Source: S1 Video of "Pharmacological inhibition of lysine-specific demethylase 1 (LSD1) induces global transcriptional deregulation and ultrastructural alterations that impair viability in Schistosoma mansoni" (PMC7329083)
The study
The authors test whether the histone demethylase LSD1 of the parasitic flatworm Schistosoma mansoni could be a drug target. They culture schistosomula (the juvenile stage, made by mechanically transforming cercariae released from snails) and adult worm pairs with a synthetic LSD1 inhibitor, MC3935, or with its solvent, DMSO, and follow the parasites over several days.

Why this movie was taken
It is the vehicle control for the schistosomula, kept for 48 h with DMSO and no inhibitor (0.25% DMSO where the paper gives a concentration); a companion movie shows inhibitor-treated ones. Culture was at 37°C in 5% CO2, with medium refreshed every 24 h. It is a single transmitted-light view of many parasites in a dish, with no fluorescent marker or stain described; the methods name an inverted stereomicroscope (Leica M80) for such observations. The movie has 237 frames; the frame interval and scale are not given, and no clock or scale bar is seen in the frames supplied.

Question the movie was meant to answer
What are the motility, body shape, and granularity or opacity of schistosomula after 48 h in DMSO alone?

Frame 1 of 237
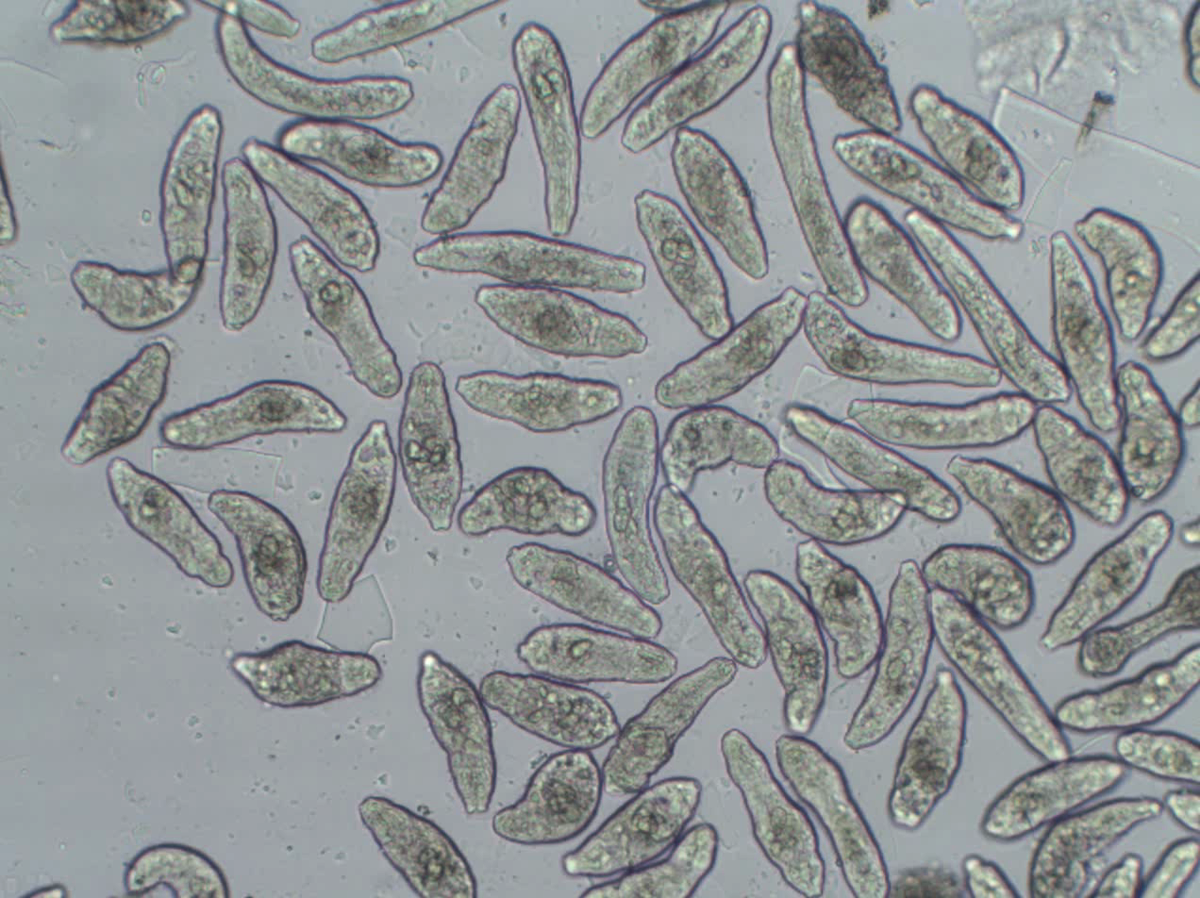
These juvenile blood flukes have lost the cercarial tail and are remodelling for life in a mammalian host. Each is a solid-bodied worm wrapped in a living syncytial tegument, with circular and longitudinal muscle beneath. Because the tissue holds nearly constant volume, circular contraction lengthens and thins the body, longitudinal contraction shortens and thickens it, and one-sided contraction bends it. In the host, such movements help schistosomula migrate through skin and vessels.

LSD1 removes methyl groups from histones and so helps set gene expression; the study asks whether blocking it harms the parasite. These worms received only DMSO for 48 h, so they show what solvent and culture alone do.

The population looks largely intact: most worms have smooth, continuous outlines and translucent, finely granular bodies, with internal detail still resolvable. The ring-like structure in the mid-body of several is probably the ventral sucker, and the darker granular patches may be gut or gland contents. Neighbours are slender, stubby, curved or locally constricted, as expected if muscles were caught at different contraction phases, though one frame cannot separate this from fixed differences in shape. A few worms, notably one near the upper edge, are darker and coarser, perhaps from contraction or damage. Motility must be judged from later frames.

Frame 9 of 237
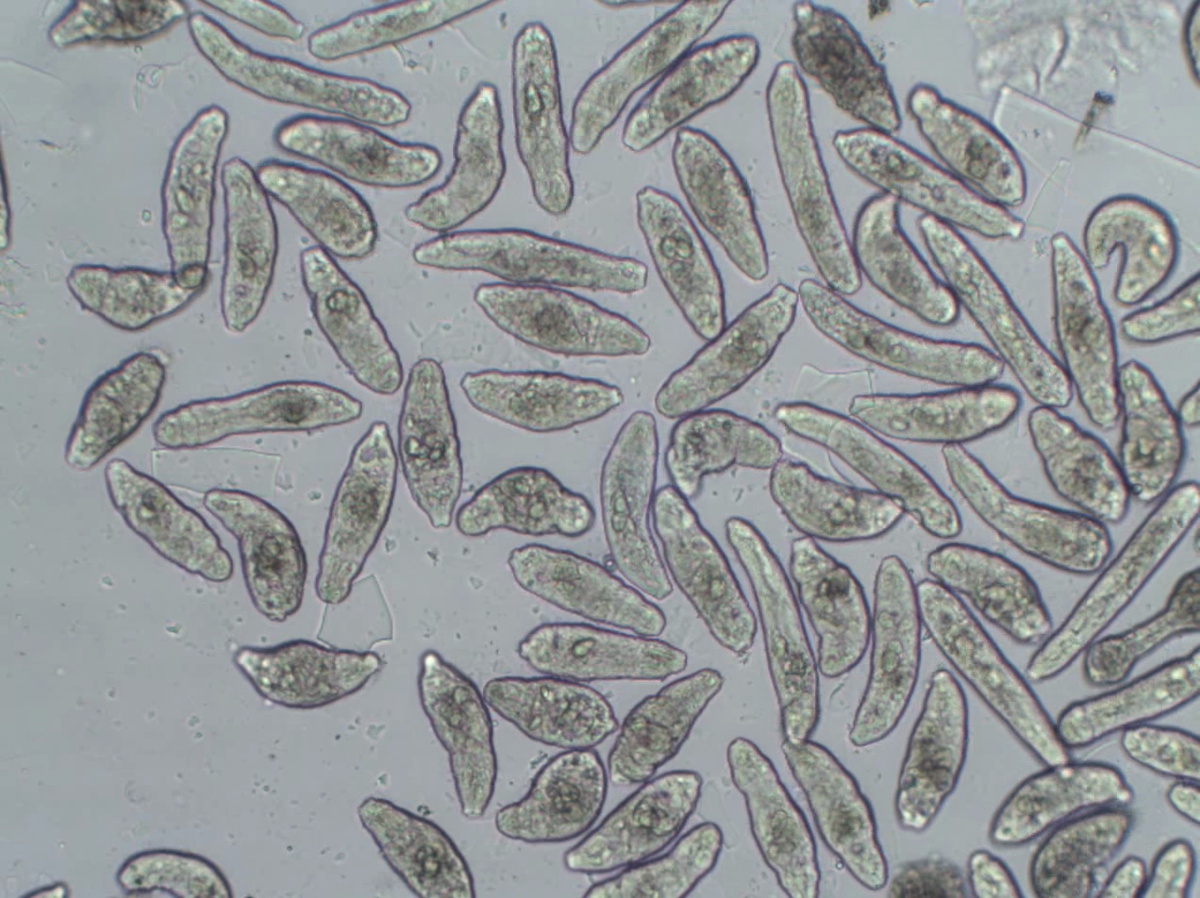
The worms are alive and contracting under their own neuromuscular control, which settles for several of them that the earlier mix of shapes reflected muscle phase. Near the right edge, one worm stretches to a much longer, thinner rod, and a stubby neighbour draws out into a slender, bent body, as expected when circular muscle squeezes tissue of nearly constant volume while longitudinal muscle relaxes. Another worm, in the upper left, shortens and thickens instead. Contraction along one side curls an already bent worm into a tight hook, while a curved worm near the upper edge straightens.

Neighbours do different things at the same time, so fluid drift cannot explain the changes. Most worms stay near their starting places, probably because they get little grip on the dish. The stretched bodies look more evenly translucent, so part of the apparent darkness may depend on contraction. The dark, coarse worm at the upper edge barely changes, leaving damage possible there. After 48 h in DMSO, motility clearly persists.

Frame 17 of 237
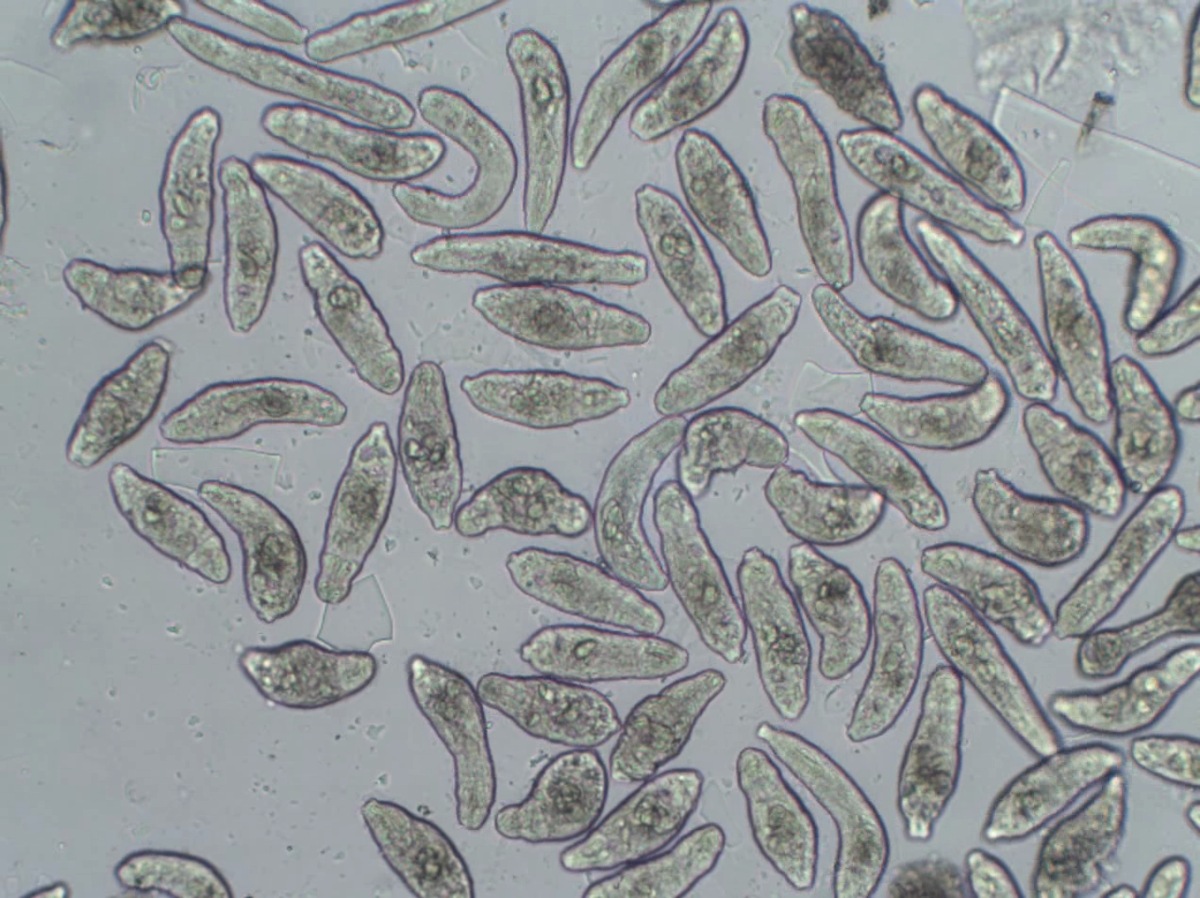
Individual worms now reverse their shape changes, so the same body wall both extends and shortens. The worm near the right edge that had drawn out slender and bent loses over a third of its length and becomes stubby, slowly at first and then quickly, as a burst of longitudinal contraction would produce, before re-extending slightly; its largest step falls where about one frame is missing, so it was less abrupt than it looks. The rod nearby shortens more gradually. Near the top, another worm shortens, holds, then lengthens beyond its starting length, completing a cycle within this interval. Elsewhere a worm thins into a deep C, while the tightly hooked one opens to an elbow.

As worms shorten, their granular contents look denser, probably because tissue is packed into a thicker optical path. This strengthens the view that some opacity is posture rather than damage.

Activity is uneven: several translucent worms barely move, so stillness alone does not mark injury. The dark, coarse worm at the upper edge remains fixed, leaving its viability unresolved.

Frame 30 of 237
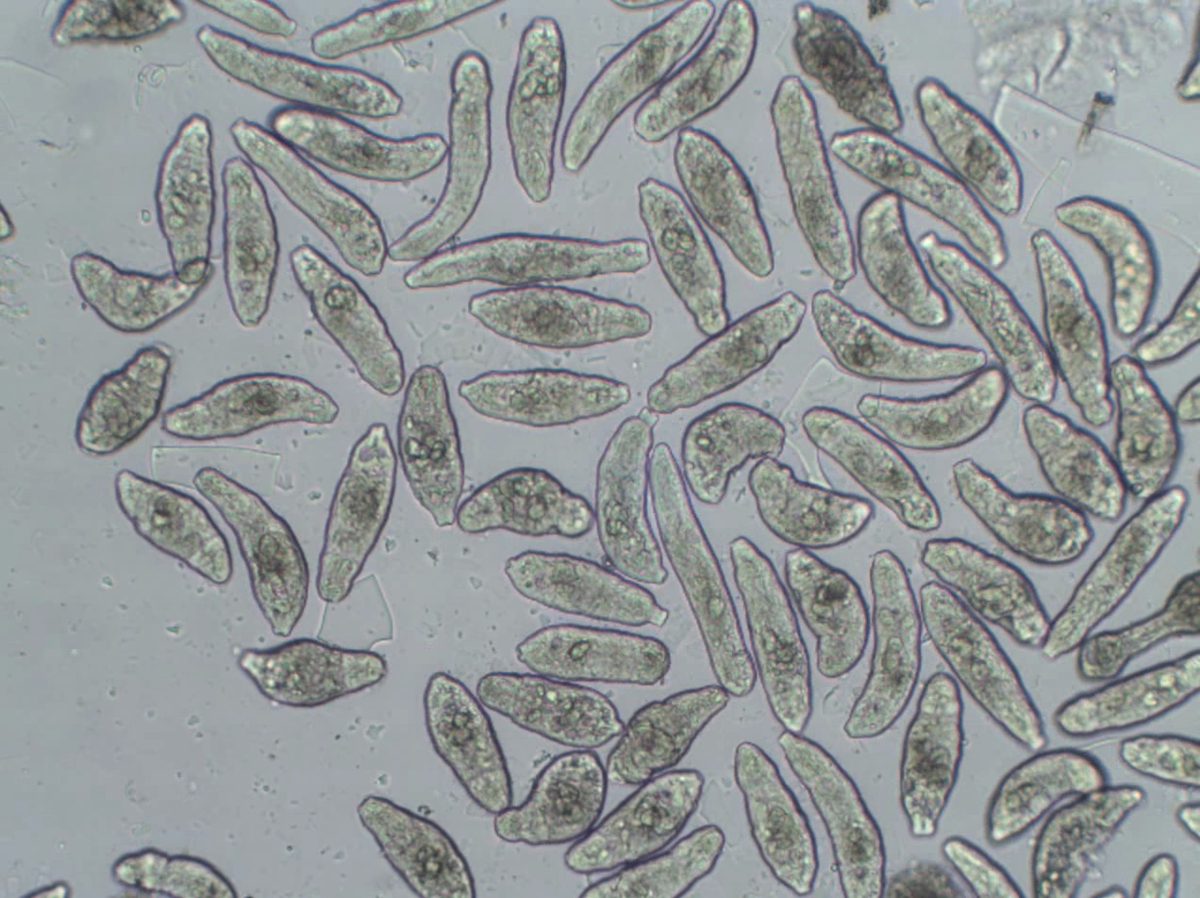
Body-wall muscle in these worms is controlled regionally as well as along the whole body. One worm on the left draws only its lower end into a narrow point while the rest keeps its width, and a stubby worm toward the right pushes out a tapered end from a still-thick body. Probably local circular muscle contracts there while longitudinal muscle relaxes.

Bends also relax. The deep C near the top uncurls steadily into a slender worm, and the elbow-shaped worm opens into a smooth crescent, then thickens. In the lower centre, one worm first stretches thin, then shortens quickly into a plump body, again making shortening the faster phase in that animal. A central worm instead lengthens progressively while its curved neighbour shortens and straightens.

Outlines stay continuous through these strains, so the tegument of active worms appears flexible and intact, with no general darkening. The dark upper worm and a dark, constricted one at the right edge barely change.

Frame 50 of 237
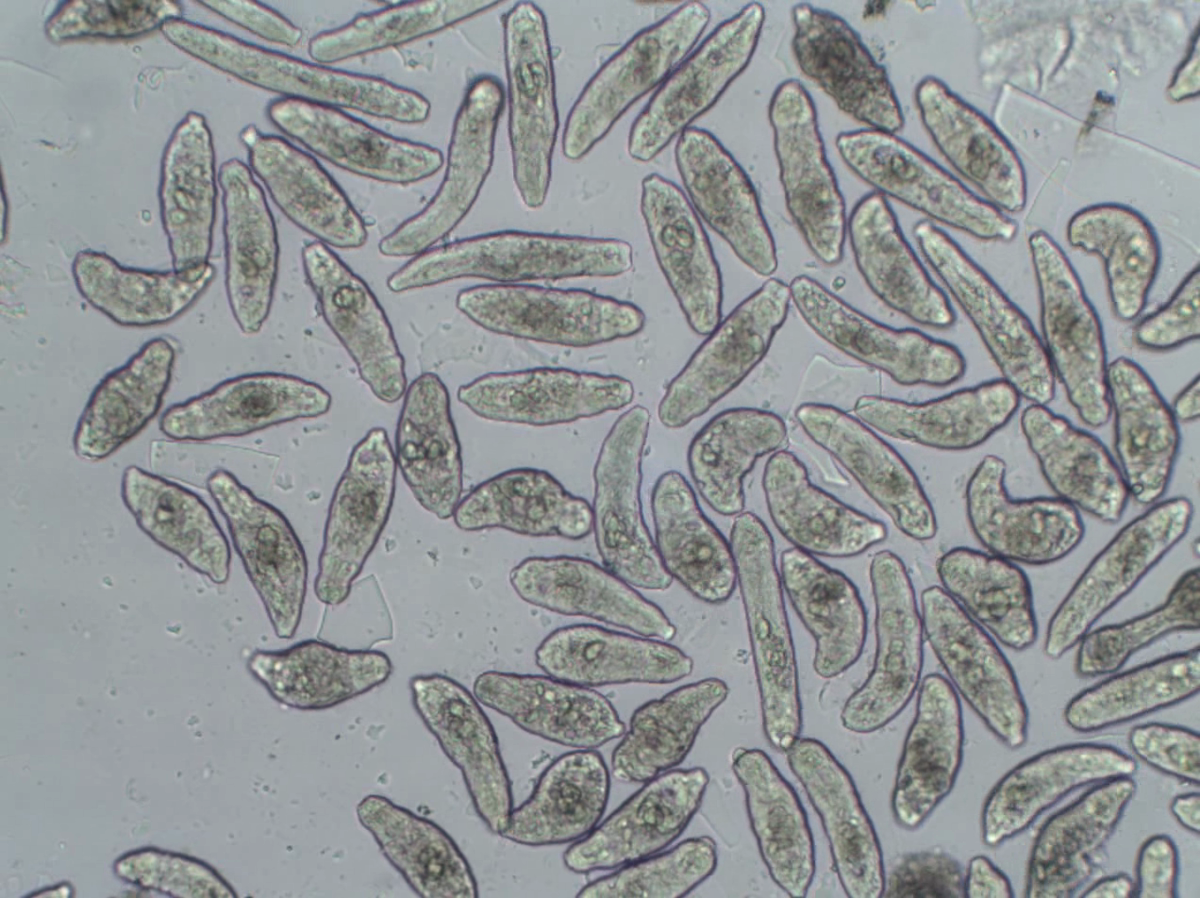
Neighbouring worms now run through opposite halves of the muscle cycle side by side, so each animal seems to set its own rhythm. In the centre, the long slender worm shortens steadily into a plump oval while the worm beside it stretches into a thin rod. This shortening is gradual, so a fast, abrupt contraction is not the rule. The dark granular patch in the stretching worm spreads out and fades, whereas the shortening worm looks coarser inside, further evidence that some opacity follows posture.

Other contractions are brief. Near the top, one worm hunches into a bend and soon re-extends; another shortens sharply, with a constriction setting off a rounded end, then partly lengthens. Probably a ring of circular muscle tightens there, much as in peristalsis. Two worms toward the right curl into hooks.

The tegument outlines of these active worms remain continuous. The dark upper worm and the constricted one at the right edge still barely change.

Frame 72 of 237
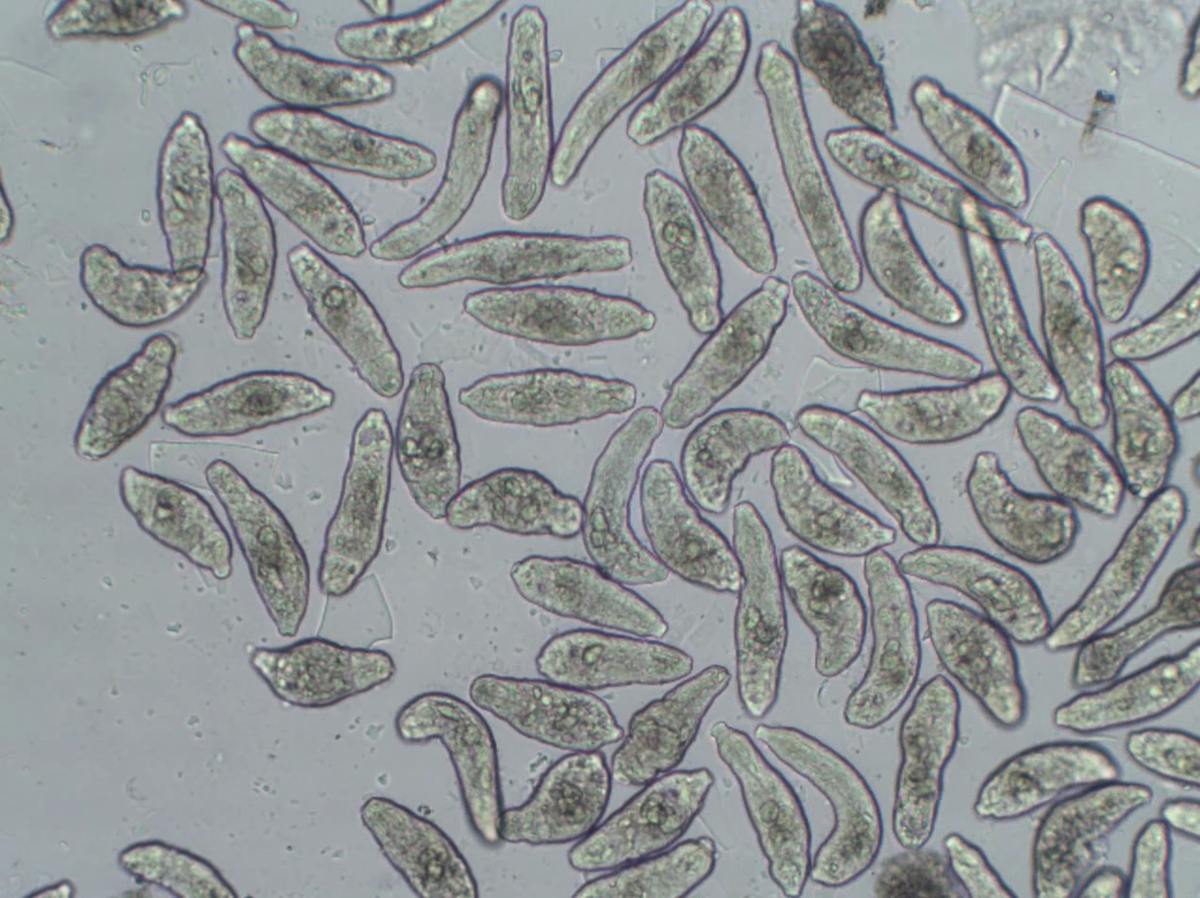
The worms keep recovering from strong contractions, so their body-wall muscle is relaxing and being recruited again, not locking into a cramp. The long rod in the lower centre loses about a third of its length steadily, becoming a plump body, then re-extends at least as quickly to nearly its former length and draws in slightly, so neither phase is always the faster one. Its dark internal patch compacts and then spreads again, consistent with gut or gland contents being squeezed and released.

Bending is also regional. A nearly straight worm at the lower left of the crowd curls into a tight hook, then straightens most of its body while one end stays bent, probably because one-sided longitudinal contraction persists only there. The earlier round-ended, constricted worm smooths out and elongates, which supports a temporary muscular constriction over fixed damage.

On the right, one worm shortens and bends, then extends across a neighbour, showing that crowding does not prevent stretching. Active worms keep continuous outlines with no lasting darkening. The dark upper worm and the dark, constricted one at the right edge show no clear contraction cycle.

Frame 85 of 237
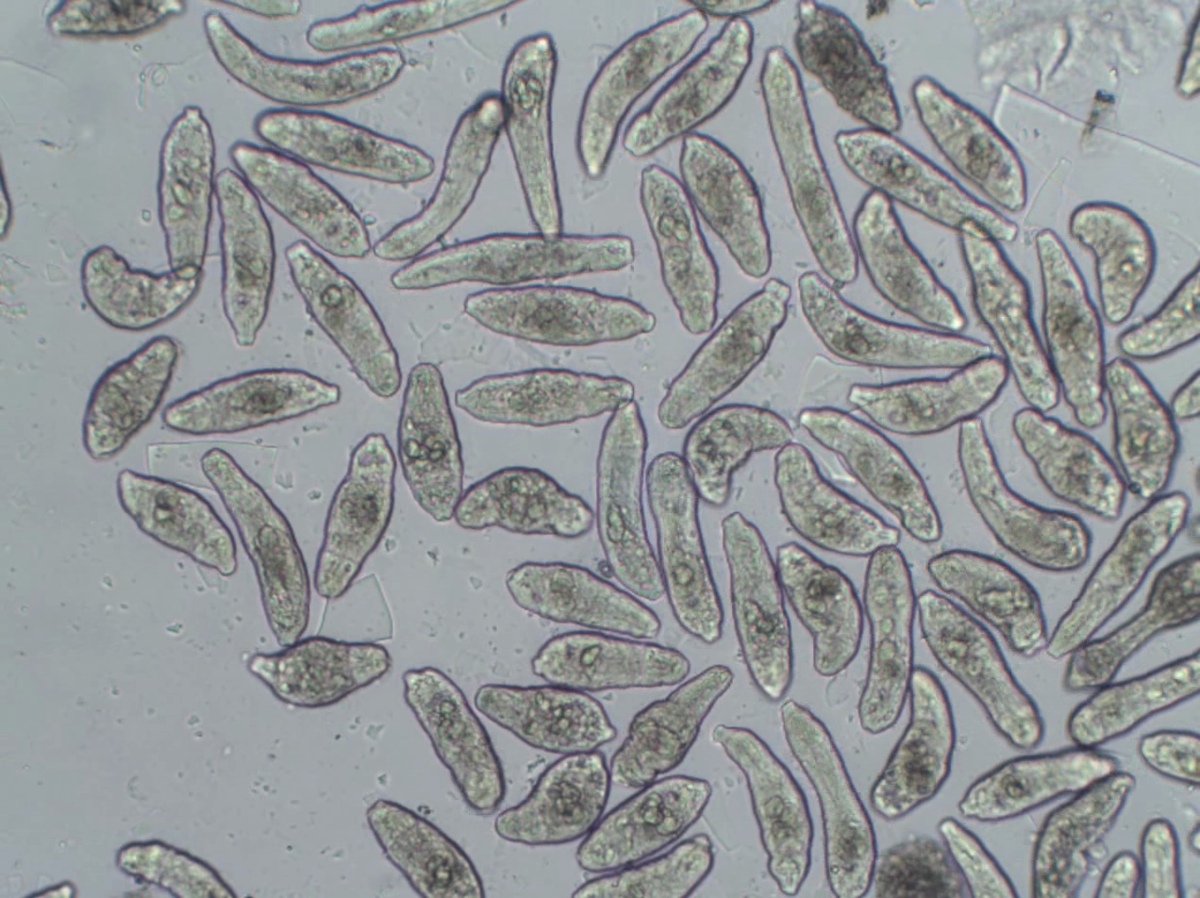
The worms are combining bending with length change in ordered sequences, so nerve and muscle are coordinating several muscle sets, probably longitudinal fibres on one side plus circular fibres at one end. Near the top, a slender worm shortens quickly into a plump body, holds, then extends mainly at one end into a long taper while the other end stays broad. Its neighbour shortens, curls into a C and re-extends.

The right-hand hooked worm stays compact at first, then pushes its narrow end out late in the interval. Its contents look less dense as it lengthens, again tying opacity to posture. Just below, one worm shortens abruptly while the next lengthens steadily, so adjacent animals remain unsynchronised.

The end that stayed bent in the lower-left worm now straightens as its body shortens, so that bend was a held contraction, not a fixed deformity. The dark upper worm and the constricted one at the right edge still show no clear cycle.

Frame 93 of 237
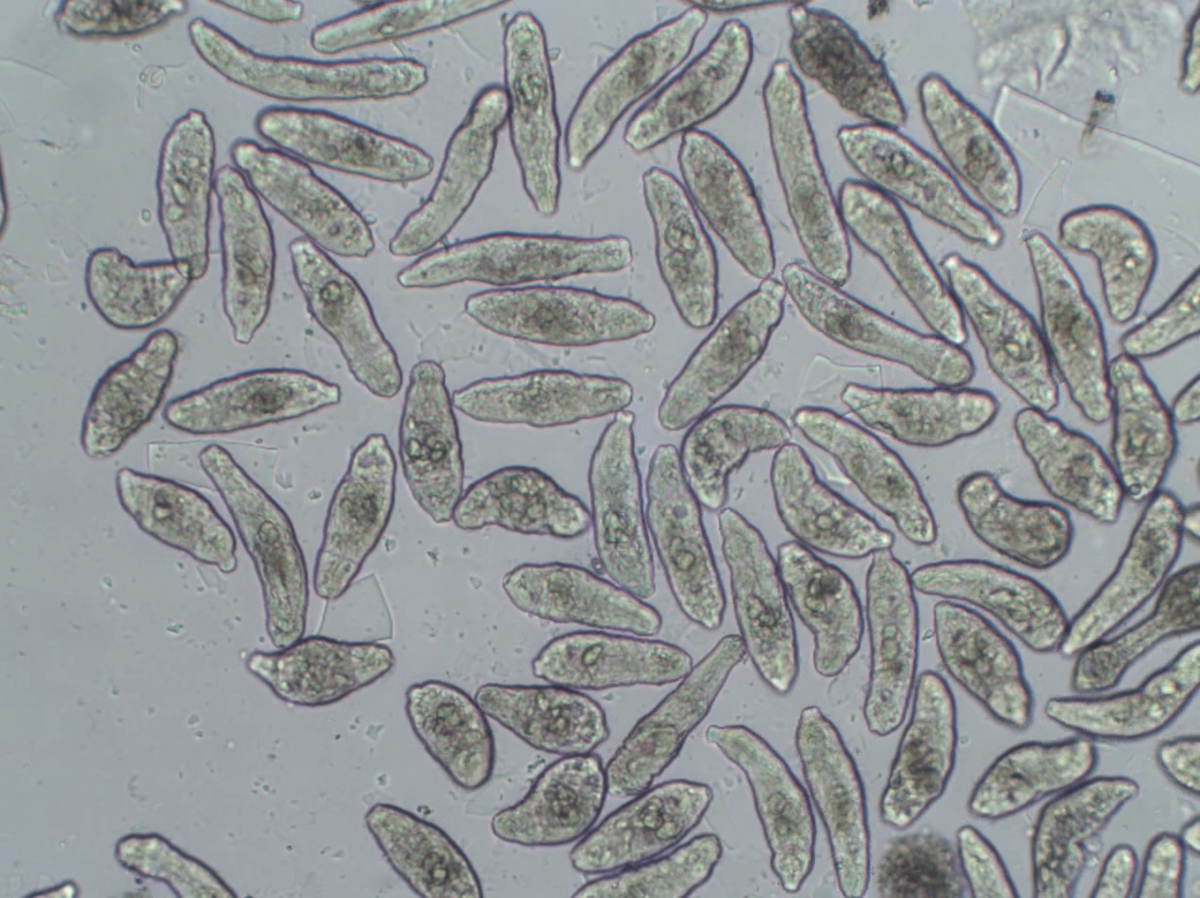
The worms are shifting tissue along their own length as well as changing overall length, which suggests that muscle tone is set region by region. The top worm that had pushed out a long taper fills that narrow end again while its broad end slims, leaving a slender body of nearly even width. Its neighbour to the left lengthens out of its curve.

On the right, a long crescent-shaped worm shortens progressively, then folds its narrow end over into a compact hook; probably longitudinal muscle contracts broadly first, then more strongly on one side. As it compacts, its contents look denser. Just below, a worm hunches briefly, then draws one end out into a slender taper. Above, another shortens abruptly with a rounded end and soon partly re-extends, whereas one in the lower centre shortens more gradually into an oval.

The outlines of active worms stay continuous. The dark upper worm and constricted right-edge worm still show no clear cycle.

